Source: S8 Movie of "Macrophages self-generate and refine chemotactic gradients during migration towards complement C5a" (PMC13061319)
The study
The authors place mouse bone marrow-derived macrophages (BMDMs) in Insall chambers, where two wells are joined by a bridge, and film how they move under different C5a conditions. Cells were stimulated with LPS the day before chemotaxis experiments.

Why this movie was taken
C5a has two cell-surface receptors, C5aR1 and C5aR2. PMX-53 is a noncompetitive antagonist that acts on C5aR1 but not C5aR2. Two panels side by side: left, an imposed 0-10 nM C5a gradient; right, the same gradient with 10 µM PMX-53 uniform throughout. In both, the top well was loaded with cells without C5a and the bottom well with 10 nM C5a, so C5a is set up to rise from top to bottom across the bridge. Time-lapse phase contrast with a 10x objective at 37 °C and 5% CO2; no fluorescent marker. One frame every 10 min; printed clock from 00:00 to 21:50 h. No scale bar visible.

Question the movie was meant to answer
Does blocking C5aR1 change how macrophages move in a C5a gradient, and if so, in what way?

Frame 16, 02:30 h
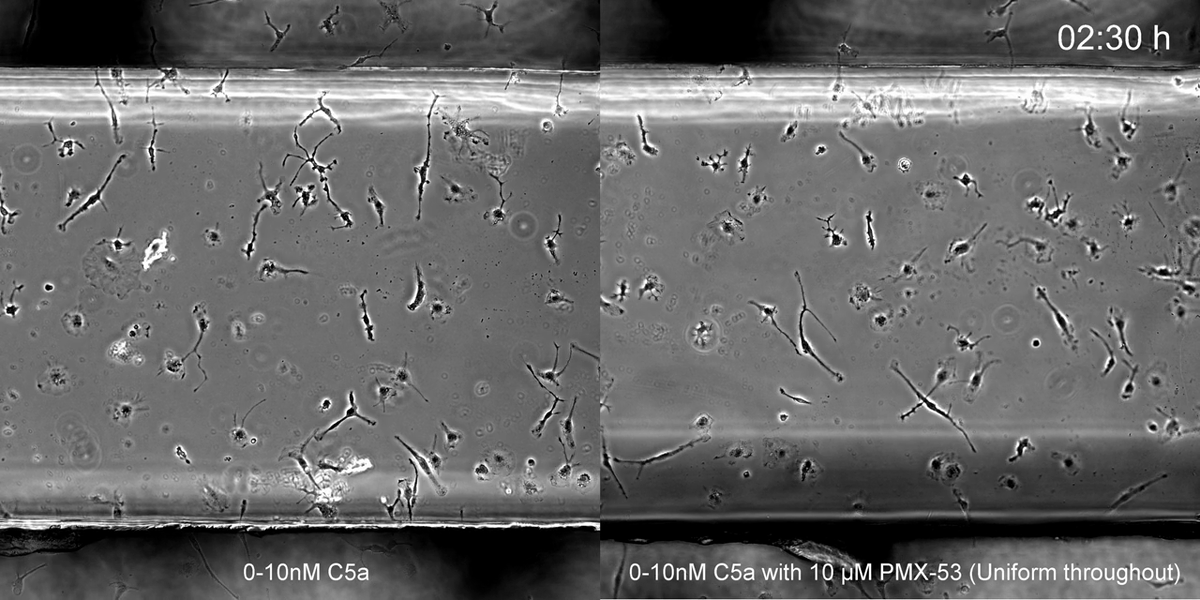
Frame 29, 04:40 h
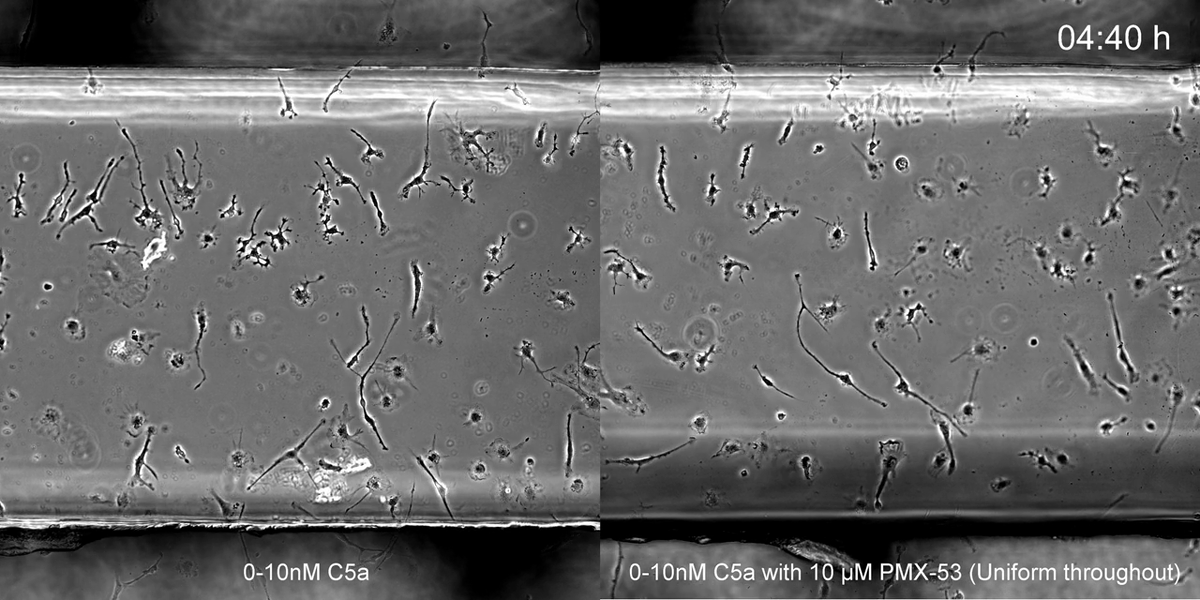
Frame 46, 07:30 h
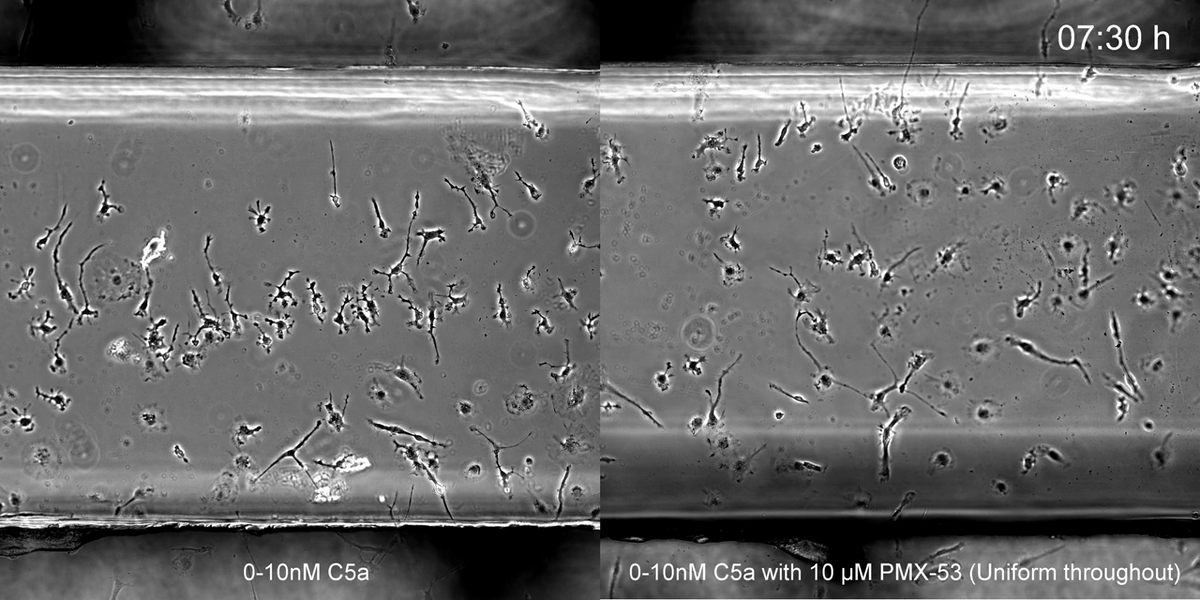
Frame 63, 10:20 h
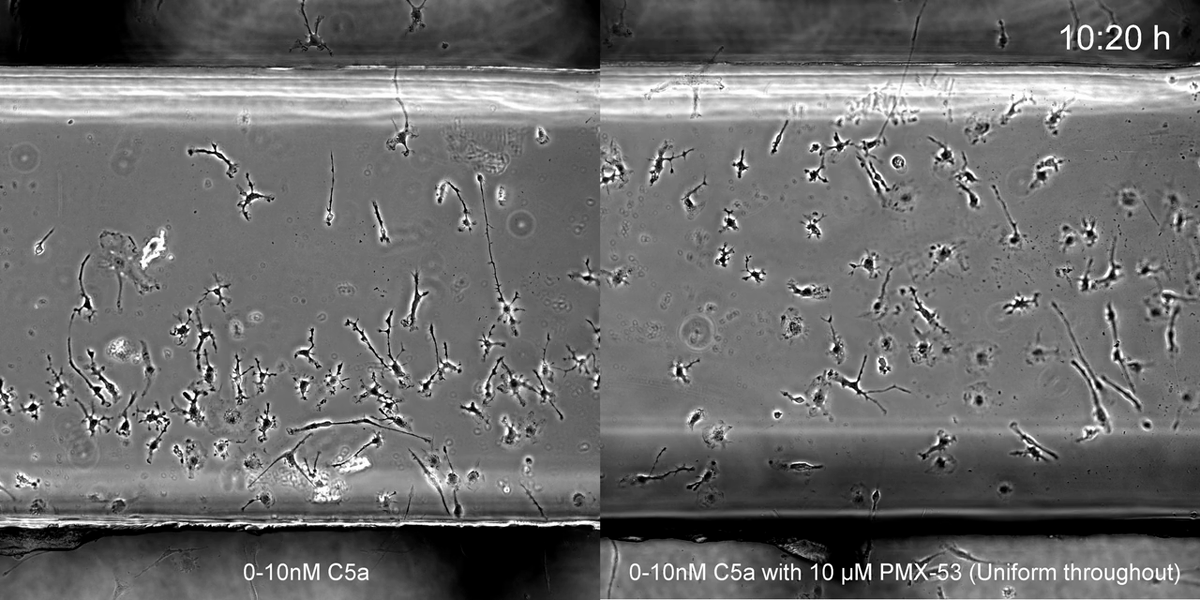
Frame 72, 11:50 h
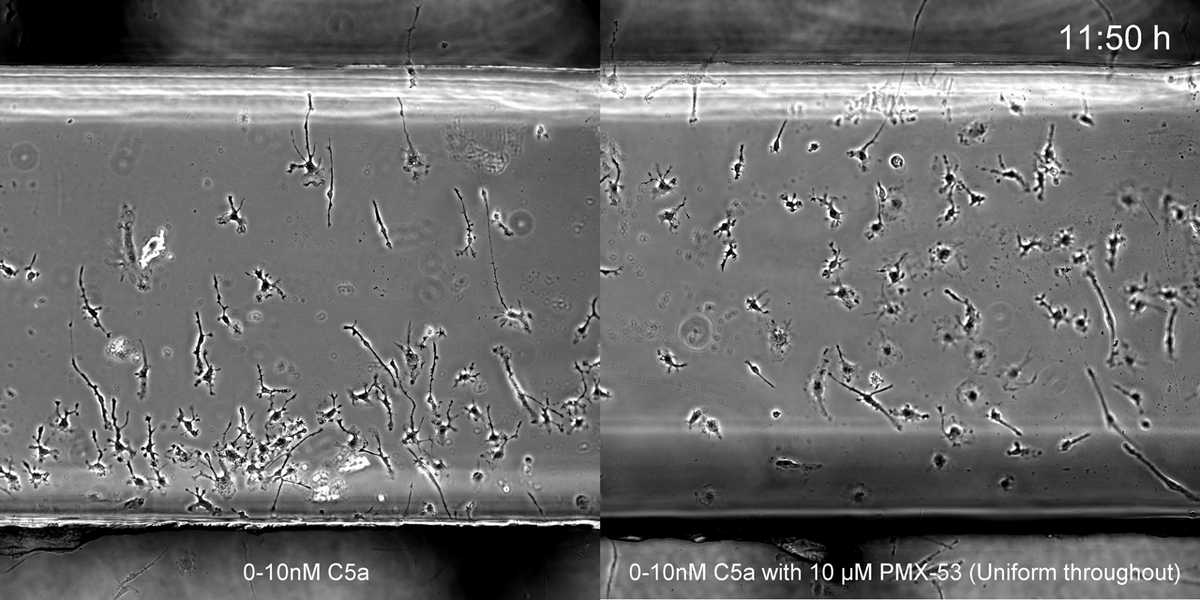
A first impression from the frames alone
Cells ahead of the band show little shared direction, and some lie across the gradient until the band arrives. Seen: while the band advances, macrophages nearer the source stay scattered, and several long spindles there lie across the gradient; at least one swings and is crowded as the band reaches it. If the imposed gradient alone steered cells, these should move toward the well too. Inference: ahead of the band C5a may be too high or too shallow relative to receptor affinity to read, and becomes readable only where the band depletes it. Contact with arriving cells is an alternative.

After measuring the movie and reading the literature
Macrophages ahead of the wave scarcely steer
In one chamber where the attractant C5a was set up to rise from top to bottom, macrophages already lying well ahead of the advancing band of cells (27 tracks in the farthest zone) showed no net drift towards the source, and drift appeared only as the band came near.

What could not be tested comes first. No C5a was imaged in this movie, contact was not separated from ligand, and none of the four other movies opened has cells waiting ahead of the front. The result rests on one chamber.

An imposed gradient is usually pictured as steering every cell in it. The untreated panel is a chance test, because its bridge already carries cells at the start. A dense band travels steadily towards the C5a well. In it, cells drift at about 2.6 px per frame with strong shared direction. Cells 40-110 px ahead drift at 0.83, and the 27 tracks more than 160 px ahead show no drift (0.00 [-0.40, 0.47]). Height on the bridge does not explain this: at fixed heights drift rises from 0.1-0.6 to 2-3 when the band arrives. The first reader's main point therefore holds, with corrections. Many cells ahead are nearly still rather than wandering; the change is graded; and lying across the gradient is not robust.

Following single cells gives weaker support. Of 24 tracks seen in both states, drift rose in 16 and fell in 8, and 13 stayed below 0.5 px per frame. Two of the largest rises look like debris swapped for a band cell.

The explanation, C5a unreadable until depleted, is the best supported but inferred. With Kd 2 nM a linear ramp offers a large occupancy difference only near the top, where early cells do drift. Labelled C5a is lowered by macrophages. Against it, early cells near the well drift slightly; early top drift overlaps that in the receptor-blocked panel; one blocked bin drifts at 0.64; and outrunning cells in S4 remain directed. A less motile resident group is a serious rival. Contact is not excluded, although cells with no detection within 30 px were steered about as well.

The paper reports the wave, weaker chemotaxis behind it and gradient sharpening, but pools all cells of this movie in Fig 6. The same laboratory's melanoma paper already states that cells ahead of the main group do not respond even in an external gradient, presumably because attractant there is homogeneously high; later work gives the saturation argument.

Verdict: a measurable effect in one chamber, and a macrophage-C5a case of a known kind; its cause is untested. Labelled C5a over resident cells, or mixed-in C5aR1-deficient cells, would decide between ligand and contact.

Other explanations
1. Resident cells are a poorly motile or flattened subset (about 0.25). FOR: 38-49% of steps move ahead against about 80% in the band; 13 of 24 tracks did not join. AGAINST: tracks 19, 23 and 31 were mobile before (0.7-2.2 px/frame) and then drifted at 1.7-3.0; moving steps far ahead still lacked direction (cos 0.03).

2. Contact, crowding or a signal from band cells (about 0.15). FOR: a spindle is touched and crowded at frames 57-63; the authors allow for secondary attractants and report apyrase speeding chemotaxis. AGAINST: at 0-40 px, steps with the nearest detection 30-45 px away drifted 1.96 [0.82, 2.88] (29 tracks) against 2.19 for crowded ones (64 tracks). Only 4 steps had no detection within 45 px, so contact through long processes is untested.

3. Tracking artefact (about 0.05). FOR: tracks 47 and 53 look like debris-to-cell swaps, inflating the paired result; static debris that escaped the filter lowers drift ahead. AGAINST: the tracker finds strong drift in the band and in S1 and S4, and the cos of moving steps, which ignores still objects, also falls ahead.

4. No usable C5a gradient on the bridge: unlikely. Fig 5B's no-cell control is near-linear.

PMX-53 panel, same front line: ahead bins are mostly near zero (0.22, 0.13), but 110-160 px gave 0.64 [0.24, 1.09] and the -30 to 0 bin 1.28 [0.44, 2.02]. A rise of 0.64 with the receptor blocked shows that small drifts of this size are within chamber noise or incomplete block.

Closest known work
Nearest: PMC4196730 (melanoma and LPA, 2014; opened by keyword): "cells ahead of the main group do not respond even when an external gradient is applied", presumed to sit where LPA is homogeneously high. Same phenomenon and reading; other cell, attractant and breakdown route. Left as new: the case in macrophages and C5a, the drift-by-distance measurement, and the partial joining (11 of 24 tracks).

PMC4794234 (Tweedy 2016; opened by keyword): receptors at the very front of a wave saturate so those cells drop back; Insall-chamber velocity profiles with degradable and non-degradable attractant. Dictyostelium.

PMC7066204 (Tweedy and Insall 2020; opened by keyword): imposed gradients work only within about tenfold of Kd.

PMC13061319 (source, opened): sharpening of imposed C5a gradients; not the cells ahead.

PMC4980032 and PMC3355119: seen in search only, not opened.

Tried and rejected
Drift: corrected per panel; frame 1 left out of early measures.
Front-line choice: +/-20 px does not change the pattern.
Position confound: compared within fixed y bands.
Outrunners inflating the zone ahead: only 5 tracks and 22 steps; tracks being caught up drifted 0.58 [0.15, 0.96], 54 tracks.
"Spindles lie across": two measures disagree.
Paired recruitment as strong evidence: weakened by suspected swaps in tracks 47 and 53.
S1, S3, S4 as replicates: no resident cells. S3 at 100 nM was poorly directed at the front and up to 110 px ahead (cos 0.31-0.39) but 0.60 beyond that (15 tracks), so it does not show steadily worse steering ahead; the farthest S1 and S4 bins move about 0.3 px/frame and are probably debris.
One chamber only. No calls remain; the last two literature searches were refused, so the search is incomplete.

